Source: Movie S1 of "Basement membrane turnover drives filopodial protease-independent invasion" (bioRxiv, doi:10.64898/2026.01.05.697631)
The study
The authors build a mathematical model of a cluster of tumour cells interacting with the basement membrane, the thin collagen IV- and laminin-containing matrix around it. They compare the model with spheroids of cultured human mammary cells.

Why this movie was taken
It is the in vitro reference for the simulations. It shows one spheroid of MCF10 cells with the PSD4/EFA6B gene knocked out. Spheroids were formed for 48 h in non-adhesive dishes, then embedded in fibrillar collagen I gel (2.5 mg/ml); imaging began 48 h later. No drug treatment is mentioned. Single panel, 20X/0.45 phase contrast, greyscale; there is no fluorescent marker, so neither the basement membrane nor any protein is specifically labelled. Images were taken every 30 min for up to 72 h. The yellow clock runs from 0:00:00 to 3:00:01, apparently days:hours:minutes (about 72 h). Scale bar 100 µm.

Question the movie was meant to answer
How do the size, outline and surface of the spheroid, and its border with the surrounding gel, change over time, if at all?

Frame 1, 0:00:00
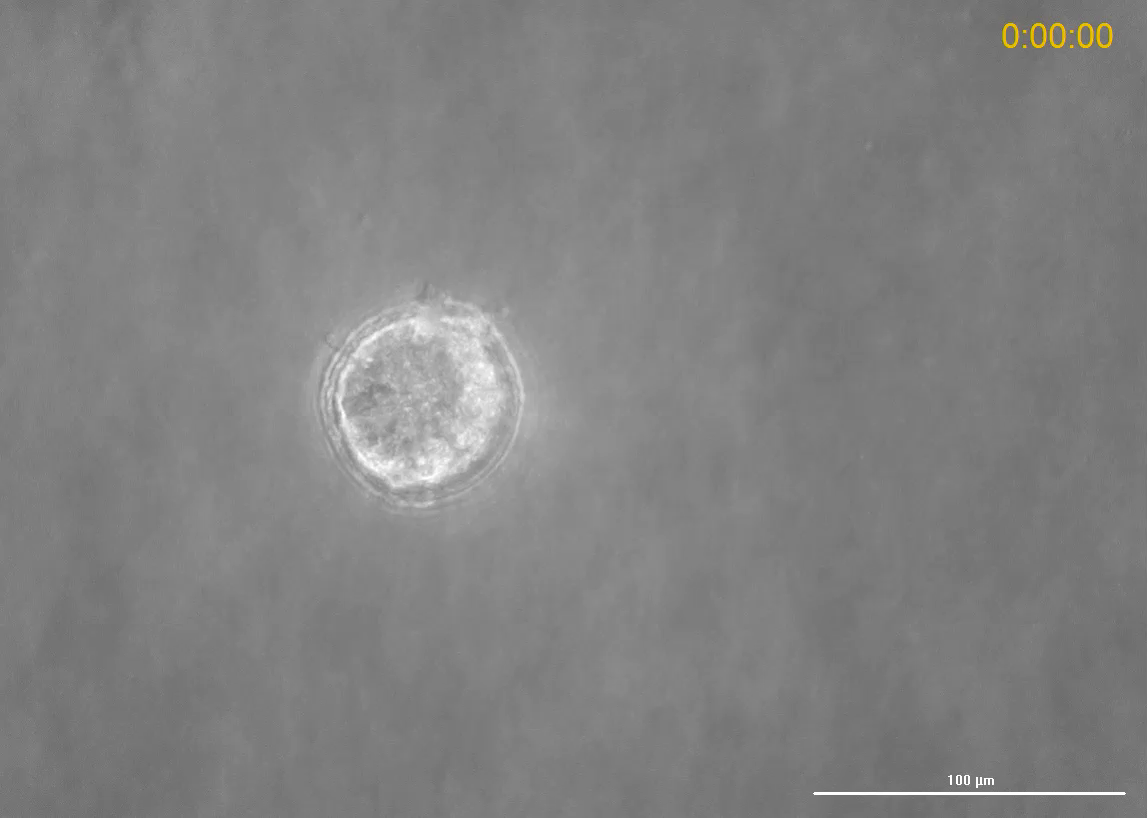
The MCF10 mammary epithelial cells here form a compact ball held together by cadherin junctions and cortical tension. In such cultures the outer cells normally grip, through integrins, a thin basement membrane of laminin and collagen IV that they largely secrete themselves; beyond it lies fibrillar collagen I. That sheet restrains the cluster elastically and separates the cells from the stromal-type matrix, so escape requires it to be stretched, degraded by proteases or pushed through by protrusions. EFA6B is an exchange factor for the GTPase Arf6, and in other work its loss weakens epithelial junctions and polarity and promotes invasion into collagen. The movie therefore asks whether this knockout cluster stays contained as it proliferates and pulls on its surroundings.

After 48 h in the gel, the spheroid is still confined: it is nearly round, about 65 µm across, with cells packed too tightly to tell apart and no strands or single cells in the collagen. A smooth rounded outline suggests that tension and confinement are balanced all around. The concentric rims could include basement membrane, but phase halos from a curved object look similar, so I would not assign them. Small tufts at one pole of the surface may be early protrusions, or attached debris or matrix; only later frames can distinguish these.

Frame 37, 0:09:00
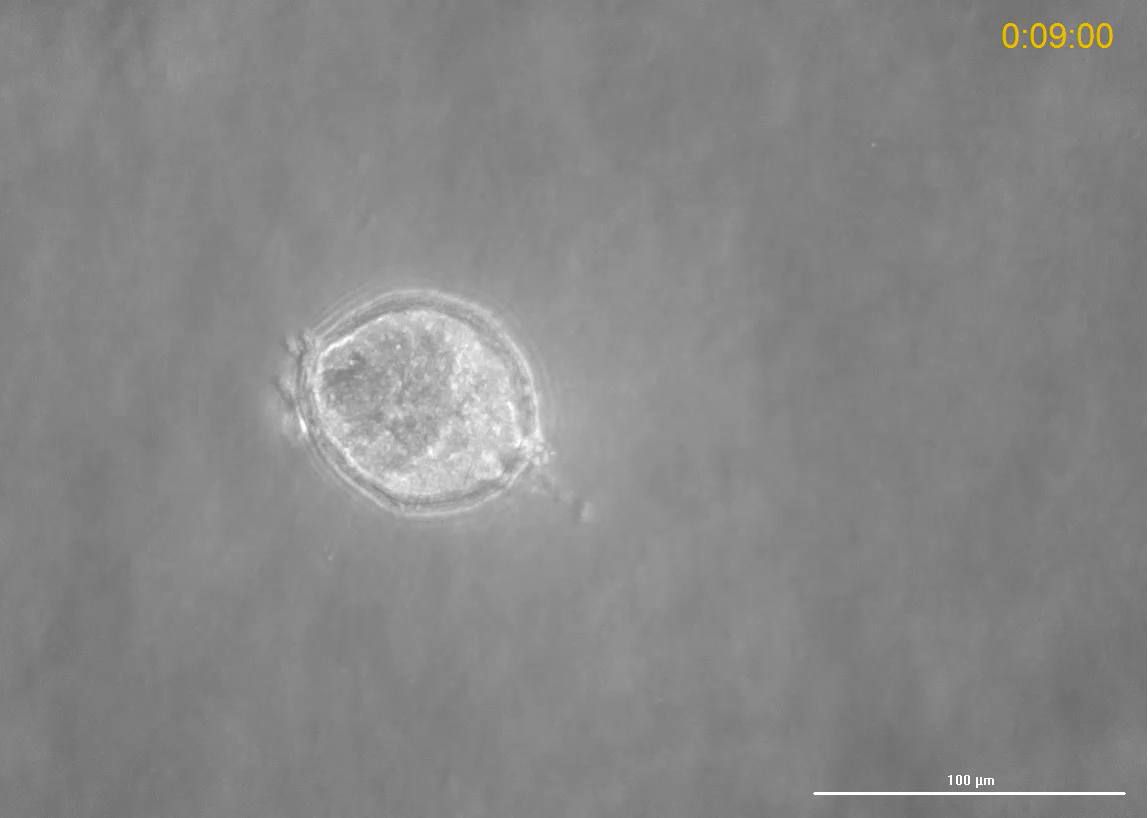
Over these nine hours the cluster enlarges and its outer cells begin probing the collagen, but it stays contained. Its diameter rises gradually from about 66 to 75 µm, which probably reflects proliferation, with some flattening or swelling possible; I cannot resolve individual divisions.

Small tufts and thin processes appear and vanish at different places on the surface, and the outline is drawn into blunt corners where some of them emerge. By 9 h the spheroid is slightly elongated between a knobbly patch on one flank and a fine strand on the other, which ends in a bead roughly 20 µm out. This turnover and local deformation favour actin-based protrusions gripping and pulling on fibres over the inert debris I considered earlier. The bead could still be a shed fragment, and rotation of the whole cluster, known in MCF10A acini, could shift sites too.

The cell mass bulges toward the rim at these corners, perhaps marking weak points in the basement membrane, but no cell body has left.

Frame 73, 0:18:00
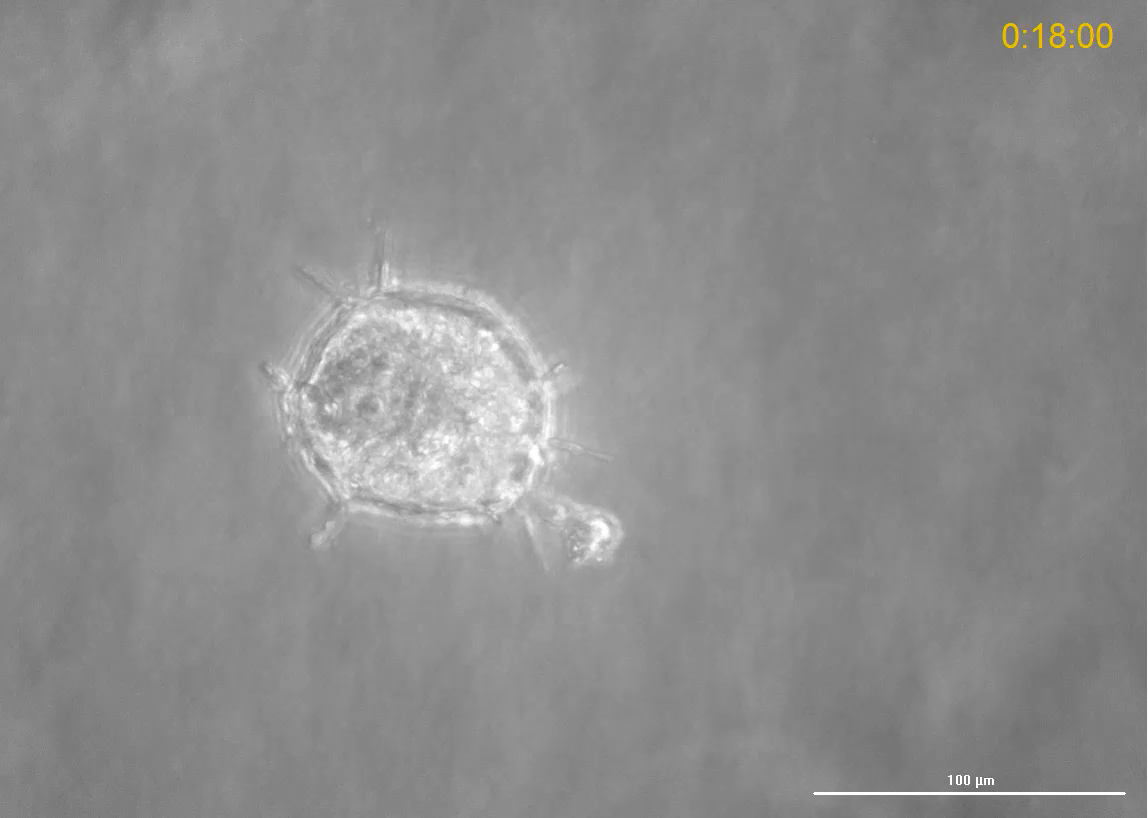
The spheroid now appears to breach its boundary at one site, while outer cells elsewhere still only probe. Where the beaded strand emerged, cells pull back to a stubby bulge by 12 h, re-extend as a thicker stalk by 13.5 h, then fill a bright, rounded tip. By 18 h that tip is about 20 µm across, cell-sized, and still joined to the cluster. This makes a shed fragment unlikely and fits a cell moving out through a narrow opening, although a swollen protrusion or a dying extruded cell is possible.

Slender spikes come and go until about 15 h, then become longer and more numerous, ringing the spheroid by 18 h. The outline is angular at their bases, as expected if actomyosin pulls on collagen there. Between them the rim stays continuous, so escape is local, probably through a protease-weakened or mechanically widened gap in the basement membrane, which is not labelled.

The main body keeps enlarging, to roughly 80–85 µm, so this outlet has not visibly deflated it.

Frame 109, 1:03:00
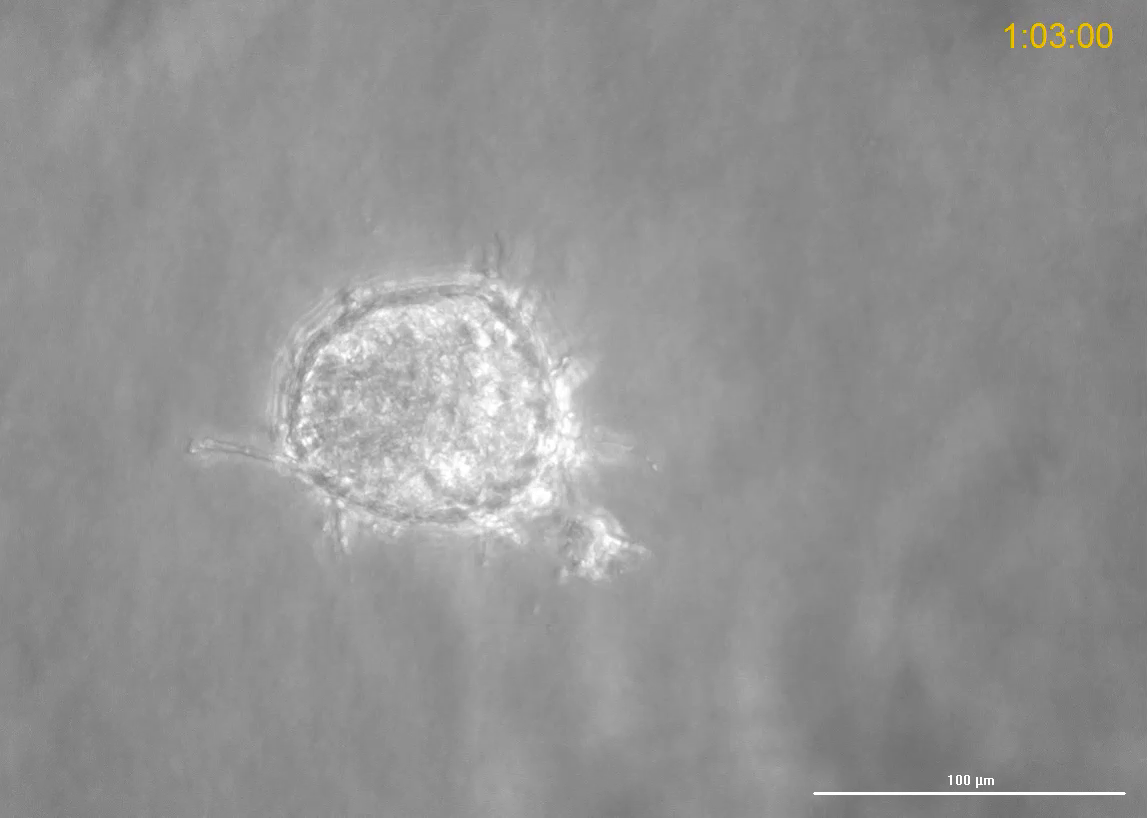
The escaping mass now behaves like a living, exploring cell rather than a swollen or dying one, but it has not migrated away. It stays rounded until about 21 h, elongates and sends processes into the collagen by 22.5 h, rounds up behind one long outward process at 24 h, and is spiky again by 27 h. This cycling suggests that it grips the fibres without gaining enough traction to advance, or that the cluster still tethers it: from about 23 h a bright bulge, perhaps a follower cell, sits at the outlet nearly touching it, and a faint link to the flank may remain at 27 h.

A second probe beside it extends and fails. A beaded process with a bright tip lengthens from the flank to about 35–40 µm by 21 h, holds until 25 h, then collapses almost to its base by 26 h, leaving tiny remnants where its tip had been. The tip probably adhered to collagen and shed membrane as the rest contracted. The flank around both exits turns knobbly, so the boundary there is probably weakening, while the opposite rim stays smooth and continuous.

Elsewhere outer cells extend processes up to roughly 45 µm and withdraw them within hours; a new one grows from the far side by 27 h. The main body widens from about 80 to 86 µm, close to its earlier pace, so its growth has not clearly slowed.

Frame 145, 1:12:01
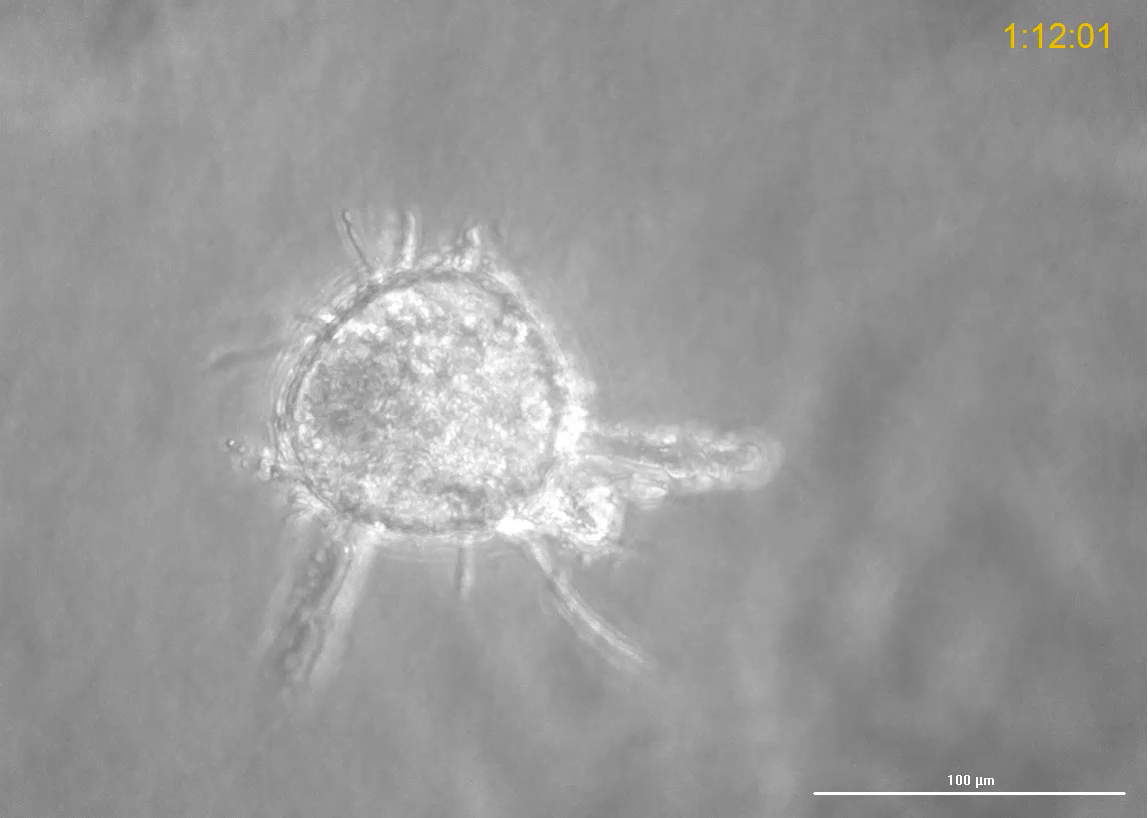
The knockout cluster now invades at several sites, and its outward structures change from thin probes to broad, probably cell-filled strands. Beside the first outlet, a process re-extends along the line of the one that collapsed at 26 h and reaches the remnants of its old tip by 28 h. It thickens at its base by 31.5 h, then advances with a blunt tip to about 65 µm by 36 h. The reuse of this path suggests that the earlier probe left adhesions or aligned collagen, and that cell bodies then follow through a gap opened by proteases and pulling. In other EFA6B-knockout MCF10A spheroids, collagen fibres align with thin protrusions and are cleaved along the invading ones (PMC8044243). Whether the strand holds one elongated cell or several is unclear.

A narrower process nearby lengthens steadily to about 60 µm. Another, on the lower flank, reaches roughly 80 µm by 33 h, then looks shorter but thicker and granular, through retraction, cell entry or tilt out of focus.

The first escaper sits closer to the cluster by 36 h and borders the main strand's base, favouring tethering over departure. The long process on the far side withdraws, so commitment remains selective. The body stays continuous, enlarges slightly and bulges toward the outlets, so the growing strands have not visibly emptied it.

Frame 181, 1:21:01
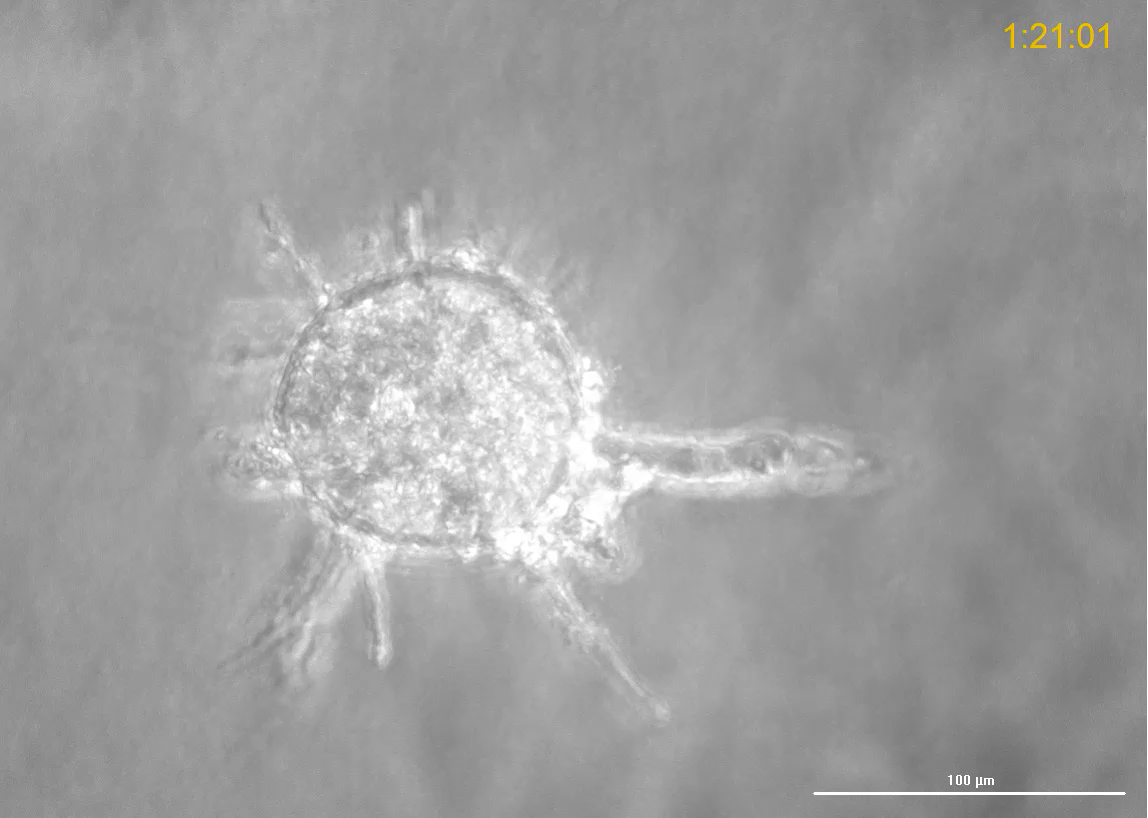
The invading strand now advances by repeated cycles: a thin front reaches out, then thicker cell material fills in behind it. The main strand keeps its blunt tip until about 37.5 h, sends a fine process to roughly 115 µm by 42 h, then thickens along that path as the tip draws back to about 90–95 µm at 45 h. Granular, swollen contents suggest one or more cell bodies inside, consistent with a leader pulling on collagen along a track it has probably widened. The neighbouring strand shortens into a bulbous end by 40.5 h, then re-extends to about 70 µm, so a setback does not end invasion.

The first escaper merges into a knobbly mass at the outlet, where the smooth rim is lost, suggesting a broader breach. A new cell-sized lobe protrudes from the far flank, and the granular lower strand splays at its end. Elsewhere the rim persists, and the body still enlarges slightly, so proliferation may be replacing cells supplied to the strands.

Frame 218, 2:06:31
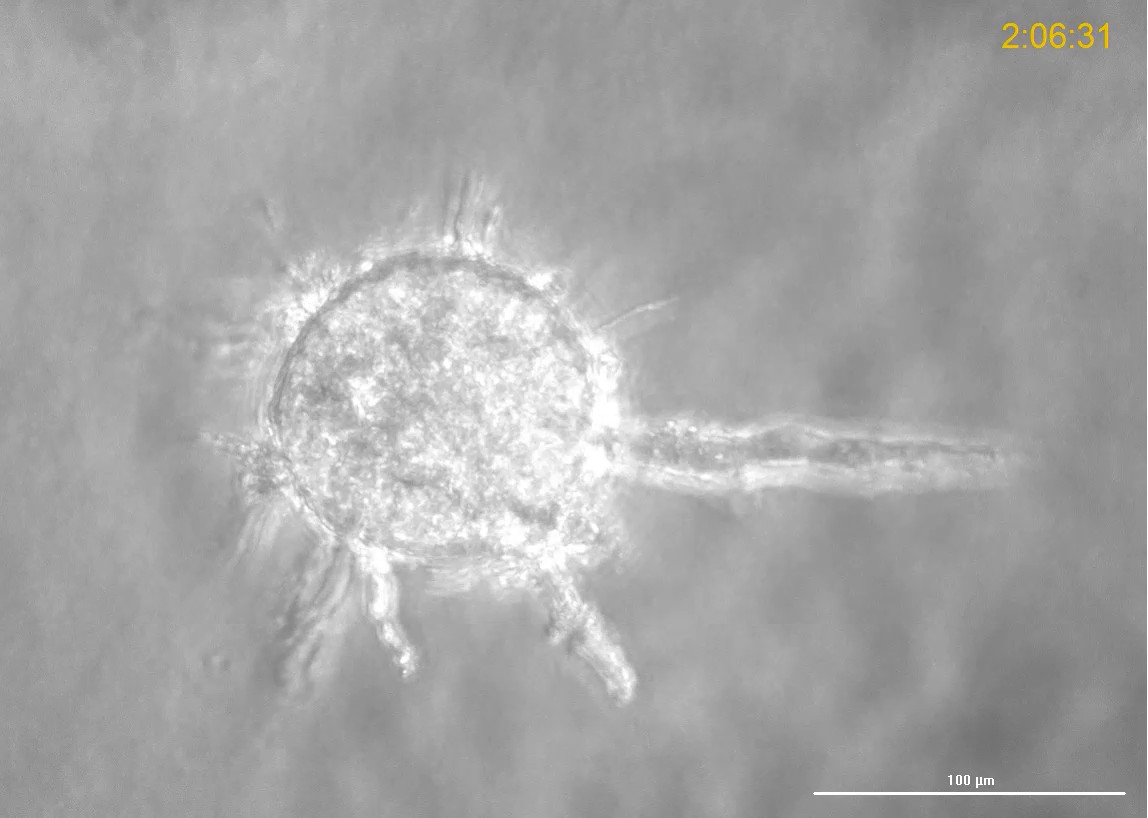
The cluster now invests mainly in its established invasion tracks. The main strand's front splits into a fork by 46.5 h and is widely splayed at 48 h. It resolves into one fine process at 49.5 h, draws back slightly to a blunter tip, then reaches about 130 µm by 54.5 h. This suggests that a leading cell tests competing protrusions and keeps the one with better collagen grip. Behind the front, the strand stays broad past where the fork was, granular near its base and smoother-sided farther out, so cell material has probably followed, perhaps as stretched cells toward the front.

The neighbouring strand stretches to about 75 µm at 48 h, then shortens to 50 µm as it thickens. A short process beside the granular lower strand, still thin at 46.5 h, also thickens and gains a rounded end, the same probe-to-cell-filled change at a third site. In contrast, the far lobe shrinks back.

The knobbly outlet mass swells into a rounded, cell-sized lobe at about 49–51 h, then flattens into the flank by 54.5 h, so the first escaper has probably been reabsorbed or overtaken as the body grows to about 100–105 µm. Enlargement despite outflow favours continued proliferation, though flattening could contribute.

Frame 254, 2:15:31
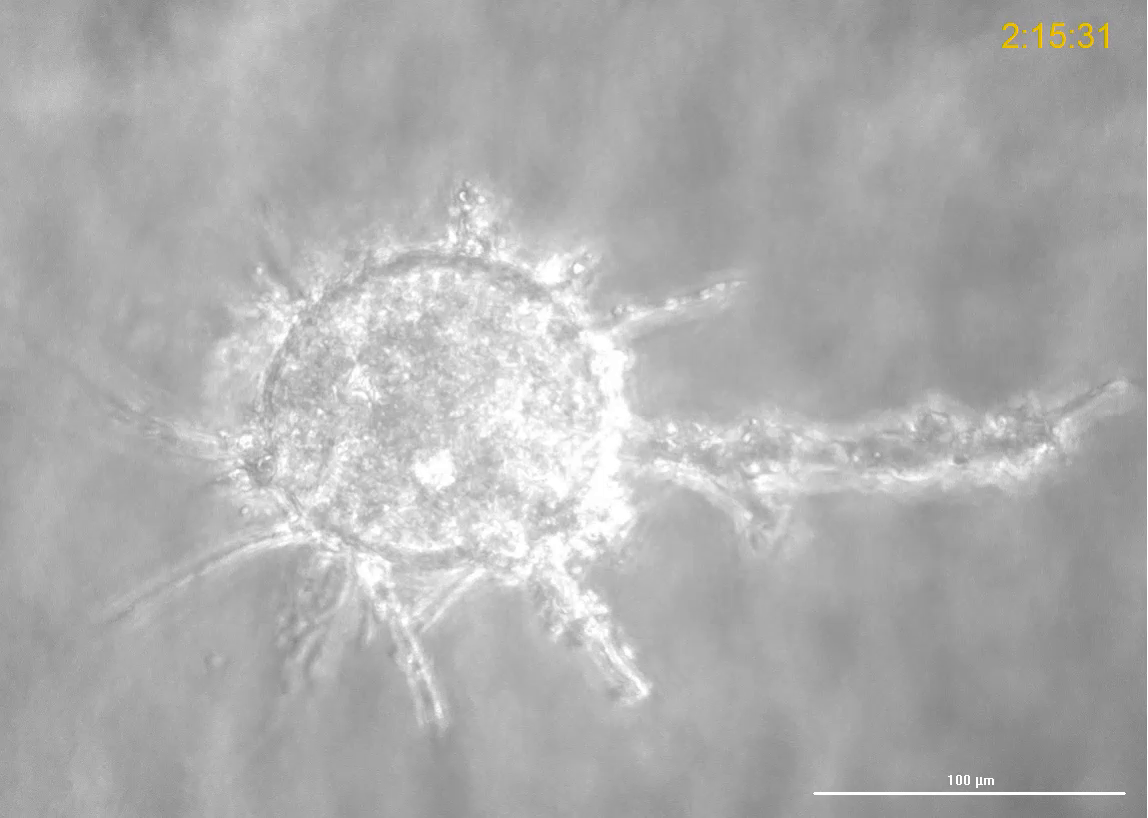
The knockout cluster extends its main track while opening new fronts, so invasion is no longer concentrated in established strands. The main strand reaches about 150 µm by 58.5 h, pauses as its blunt end thickens, then sends a fine process to about 160 µm by 63.5 h, with granular cell material filling most of the length behind. A side branch from its inner part grows to about 30–35 µm, suggesting that followers can also start leading.

The short lower strand breaks at about 58 h: its base contracts to a stub and its rounded end stays isolated in the gel. By 60 h a thin process from the stub has reached that remnant, and it later passes it to about 55 µm. Re-extension through a remodelled collagen track is likely, although focus could hide a thin link. The strand on the other side of the lower flank barely advances. On the far side, where the lobe had withdrawn, one out-of-focus process stretches at least 80 µm to the edge of the field by 59.5 h and then shortens, while another grows to about 65–70 µm, so reach alone does not commit a site.

A bright, cell-sized patch over the body persists from about 58.5 h to the end of this interval, longer than typical mitosis; it may be a dying cell or a protrusion toward the viewer. The body still widens slightly.

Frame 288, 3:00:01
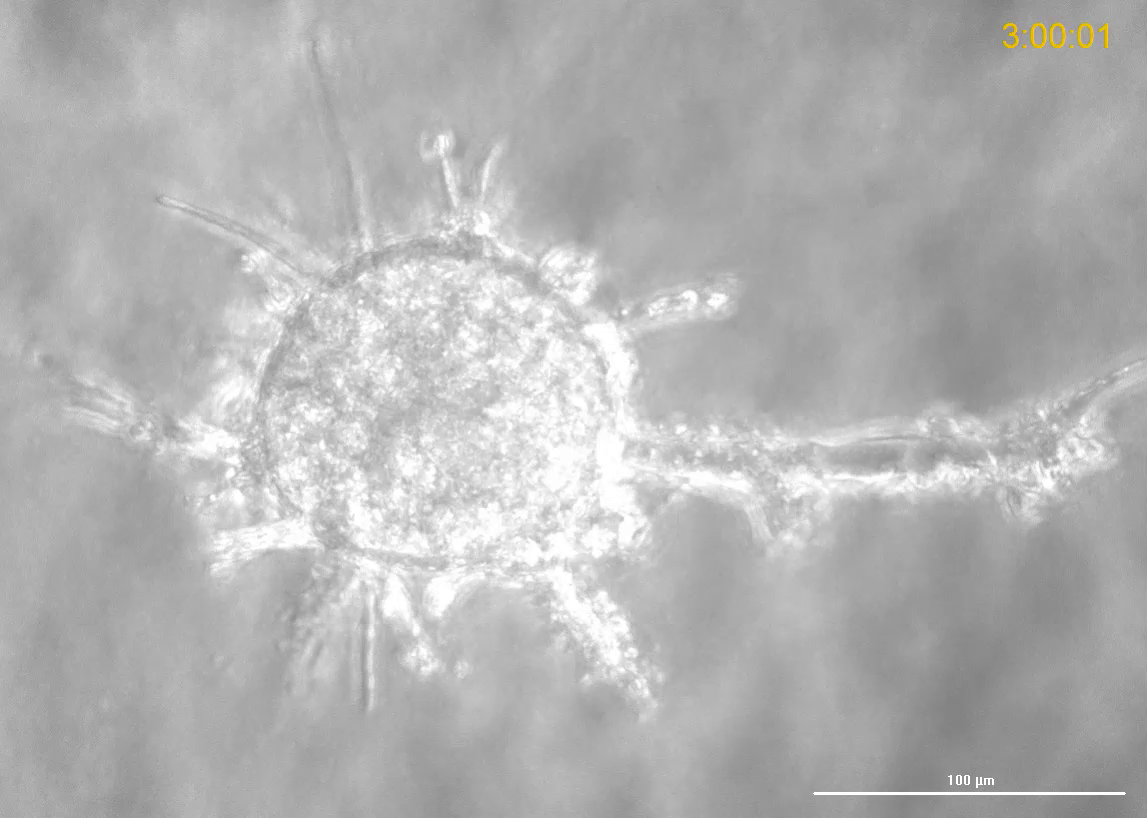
The knockout cluster ends the movie invading collectively: cells stay joined to a body that still enlarges slightly, to about 105–115 µm, and none clearly detaches. The main strand's front withdraws its fine process and becomes blunt by 67.5 h, then sends out a new one that leaves the field by about 70 h, more than 165 µm from the body. Its blunt front advances to about 150–155 µm and grows bulky and more granular, with small side processes. The inner shaft stays granular, while a smooth, parallel-sided stretch of about 35 µm persists in mid-shaft, with a cell-sized bump on its edge. Cells have therefore probably filled and fed the track rather than emptied it; the smooth stretch may be an elongated cell, and a lumen-like gap is possible but cannot be shown here.

Around the flanks, several thin processes shorten into thicker or bulb-ended stubs, whereas the one opposite the main strand lengthens and fills. New fine processes of about 50–65 µm emerge from the quieter side, whose rim remains continuous, so basement-membrane gaps probably stay local. The bright patch disappears by 65 h without a visible hole, leaving its identity unresolved.

